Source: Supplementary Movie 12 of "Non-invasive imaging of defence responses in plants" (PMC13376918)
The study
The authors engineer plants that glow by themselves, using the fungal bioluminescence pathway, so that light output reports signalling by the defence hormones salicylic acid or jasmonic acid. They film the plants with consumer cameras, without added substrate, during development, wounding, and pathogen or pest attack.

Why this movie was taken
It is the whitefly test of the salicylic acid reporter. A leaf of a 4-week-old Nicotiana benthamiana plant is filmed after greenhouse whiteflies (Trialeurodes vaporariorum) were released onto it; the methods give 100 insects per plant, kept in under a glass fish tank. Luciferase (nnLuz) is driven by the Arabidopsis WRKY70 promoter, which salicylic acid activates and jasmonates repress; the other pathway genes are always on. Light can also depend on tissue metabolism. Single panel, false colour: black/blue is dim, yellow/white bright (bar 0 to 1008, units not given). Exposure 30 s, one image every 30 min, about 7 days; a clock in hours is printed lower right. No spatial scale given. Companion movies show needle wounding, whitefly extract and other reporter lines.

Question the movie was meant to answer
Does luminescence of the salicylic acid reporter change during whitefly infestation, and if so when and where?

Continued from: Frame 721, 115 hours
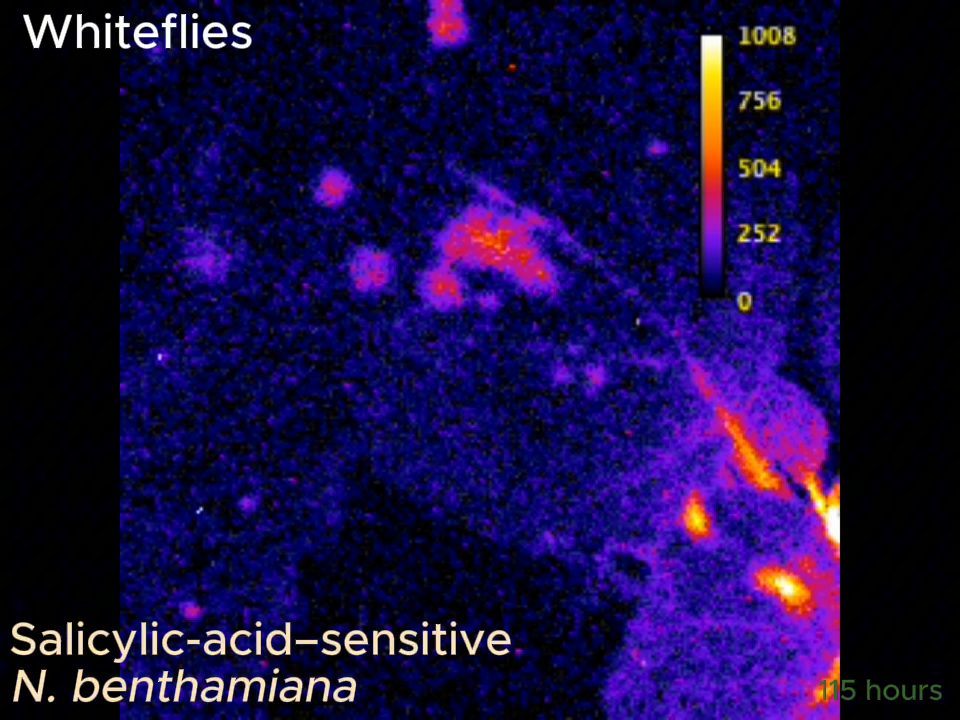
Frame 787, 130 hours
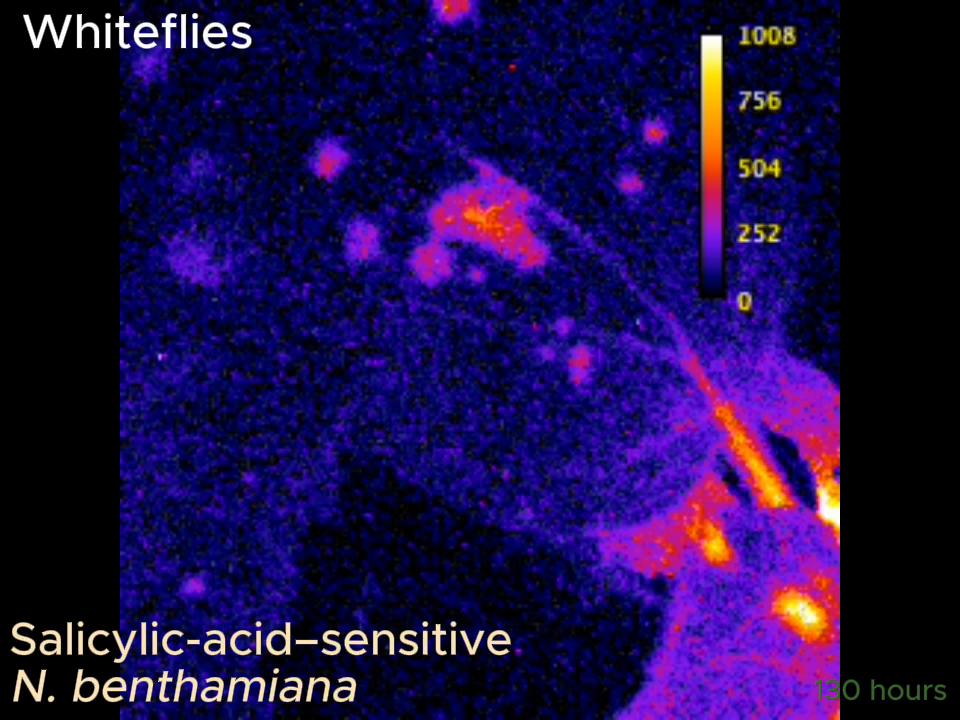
The leaf is still starting small local responses on day 6, while its older ones neither restart nor spread. The faint spot beyond the midrib has persisted and roughly doubled in brightness as it travels with the blade, so it now counts as probable WRKY70 induction. A second focus has appeared between it and the midrib. In the lower blade, one of the paired foci strengthens and lengthens, and a weak third emerges beside it. Continued feeding at new sites would explain this scatter, though no insects are visible. The side-vein patch keeps its outline and roughly its brightness, gaining slightly at its centre around 125 hours, and the older foci hold or dim, so their earlier partial recovery did not lead to renewed recruitment.

The sharply bounded bright wedge beside the petiole is probably movement: it widens as the leaves separate and dark gaps open along the petiole. Overlapping or folded tissue adding its light fits better than salicylic acid spreading, but local induction there cannot be excluded. The intense focus below drifts with its tissue and stays near saturation.

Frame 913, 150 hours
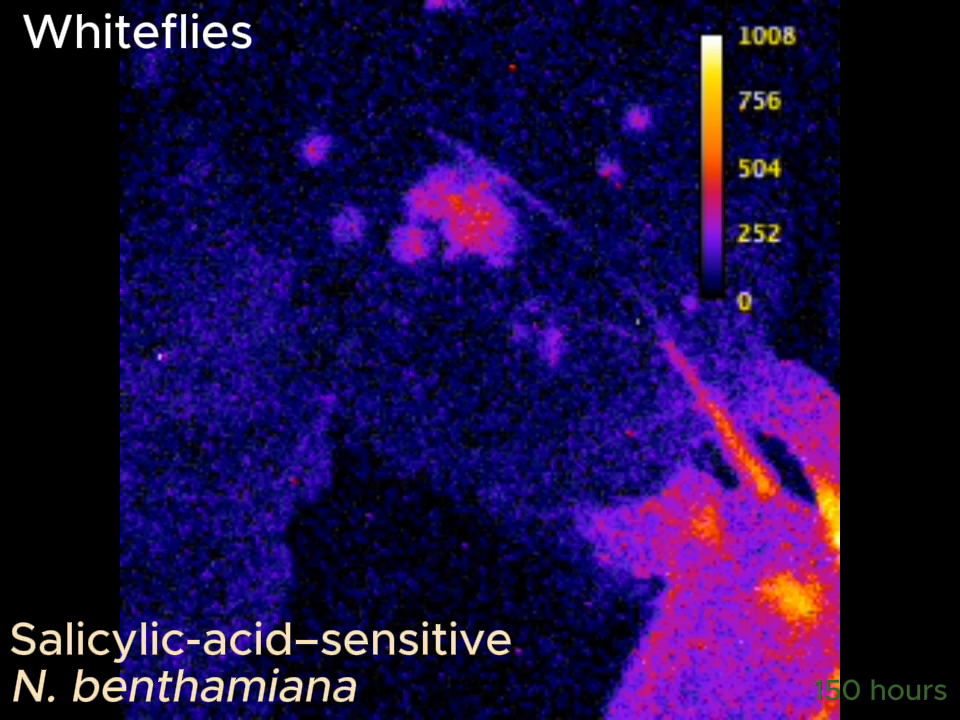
The blade's responses dim together and then partly recover, while the leaf below the petiole grows brighter as a whole. By about 145 hours the side-vein patch loses its intense centre and more than a quarter of its peak light, then regains over half of that loss by 150. The older distal sites and the late foci beyond the midrib fall by roughly 40 to 50% over the same hours and rebound; the elongated lower-blade focus recovers less. Sites of such different ages moving together suggest a shared cause, such as daily change in metabolism, leaf angle or focus, rather than each site's own pulse ending. An infested leaf with constitutive luciferase, in a companion movie, shows a ripple of about a day with no salicylic acid-responsive promoter. The patch also becomes rounder, filling the hollow beside the mid-blade site and absorbing the small focus there; a few more cells may have switched on, though tilt could contribute. The diffuse distal patch disappears by about 140 hours.

In the leaf below, the intense focus falls well below saturation while surrounding tissue brightens gradually and fairly evenly. Higher metabolism, leaf angle or a leaf-wide rise in salicylic acid signalling could explain this. Tissue beside needle-wounded leaves also brightens broadly in companion movies of this reporter, so whiteflies are not required. With no advancing front visible, spread from the focus is unproven. The petiole dims meanwhile, so it shows no rising signal linking the leaves. A faint spot near the midrib's base needs to persist.

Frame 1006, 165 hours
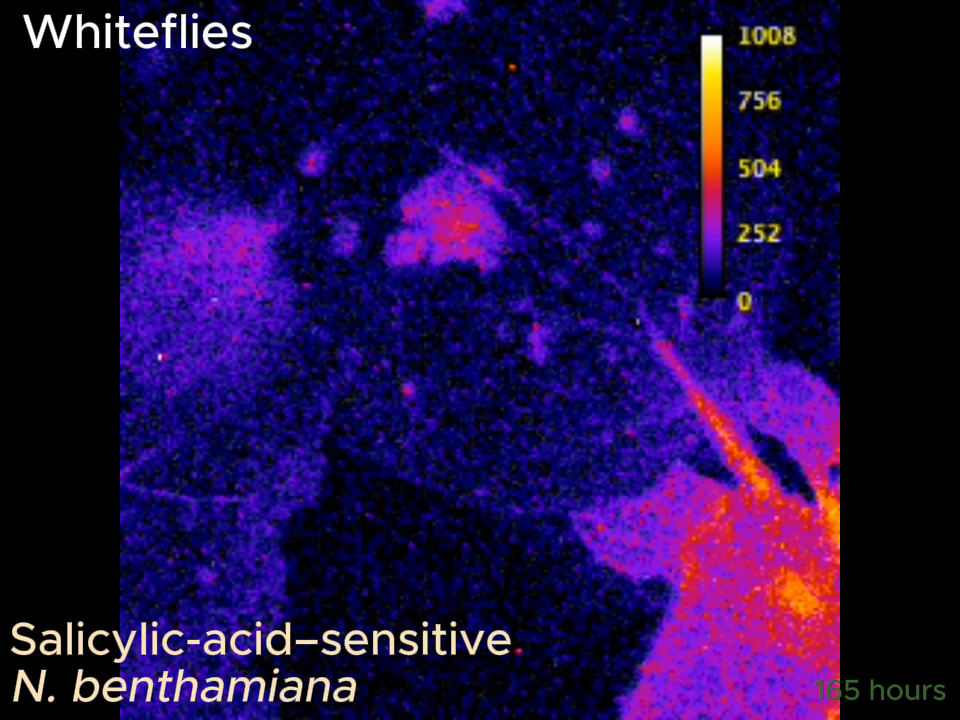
A broad, diffuse glow now rises near the infested blade's distal end, quite unlike the compact feeding-type foci. It brightens over roughly 10 hours, strongest toward the blade, then levels off. Fine vein-like lines appear in tissue below it, so another leaf probably overlaps here. Widespread WRKY70 induction in that leaf is possible, but so are raised metabolism or tissue tilting toward the camera; blur prevents a clear choice.

The leaf below the petiole keeps brightening until about 160 hours, then eases at its lower margin. Its intense focus fades late, narrowing the contrast with its surroundings, which fits broader luciferase activity but shows no travelling front.

In the blade, the side-vein patch brightens until clock 155 to 160 and then falls below where it began; the petiole and the foci beyond the midrib rise and fall at about the same time. This peak comes about a day after the last one, which fits a daily change in metabolism or leaf angle better than renewed induction. A small lower-blade focus appears and persists, as does the spot near the midrib's base, so local induction continues. A short midrib segment beside the patch also brightens late and stays bright, qualifying my earlier view that the midrib does not respond, though overlap could contribute.

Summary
This leaf makes luciferin constitutively, while the salicylic acid-responsive WRKY70 promoter sets luciferase supply; light therefore reports defence signalling, modified by metabolism. For about 10 hours the blade stayed near baseline. By 15 hours two sites exceeded the scale, enlarging until about 20 hours as surrounding cells probably switched on luciferase; they then held their size. Smaller foci appeared by 35 hours and a third site saturated by 40, growing until 45. These strong sites waned from about 50 to 55 hours, leaving a long, low tail. At about 70 hours a new response arose along a side vein, with another strong focus beyond the midrib. By 90 hours the vein's flanks had doubled in brightness around a still bright centre, which fell from about 95, leaving a broad patch that was dim at 165 hours. Small foci kept appearing into day 7, while most of the infested blade stayed near baseline. Late on, blade sites dipped together near 145 hours and the patch peaked again between 155 and 160, suggesting a daily rhythm in metabolism or leaf angle. The leaf below the petiole brightened broadly until about 160 hours, and a diffuse glow rose near the distal end, probably on another leaf. Daily leaf movement repeatedly hid and exposed bright petioles.

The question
Partly answered. Luminescence does change during infestation: compact foci appear from 10 to 15 hours and continue into day 7, scattered over the blade and once along a side vein. The 0 and 35 hour frames show the emergence of strong sites, 90 hours the vein-associated patch, and 115 and 165 hours its decline alongside new weak foci. No blade-wide response follows. Companion movies strengthen the link to salicylic acid-responsive transcription and to insects: infested leaves of the constitutive and jasmonate lines show no comparable rising foci on the blade, plain needle wounds of this line give only weak ones, and needles dipped in whitefly extract give strong, transient foci after a similar delay. Each is a single plant, no insects are discernible, and no uninfested, unwounded leaf was filmed alongside, so attribution to feeding itself is unresolved. Honeydew, injury, microbes, metabolism and leaf movement remain alternatives, and saturation hides peak output.

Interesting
1. Sites have different fates: some saturate and enlarge, others stay small. Salicylic acid amplification may have a threshold, or insect number or honeydew may differ. The difference is clear, the cause uncertain. Count insects and feeding time per site, stain for cell death, and repeat in plants expressing NahG, which degrades salicylic acid.

2. The side-vein patch brightens at its flanks between 75 and 90 hours, before its centre falls from about 95, and then nearly stops spreading. Cells may respond in turn, then become refractory or depleted. I am fairly confident of the sequence, less so of the mechanism, because constitutive luciferase output also falls several-fold over the week in the companion infested leaf. Image both reporters in the same leaf, and apply salicylic acid to old and fresh sites.

3. The leaf below the petiole brightens broadly from about 130 to 160 hours without a visible front. This could be systemic signalling, its own infestation, raised metabolism or leaf angle. Tissue beside needle-wounded leaves of the same line also brightens broadly without whiteflies, so my confidence in a whitefly-induced systemic signal is low. Cage insects on one leaf, restrain the leaves, and measure salicylic acid and native WRKY70 transcripts in distant leaves, with uninfested controls.

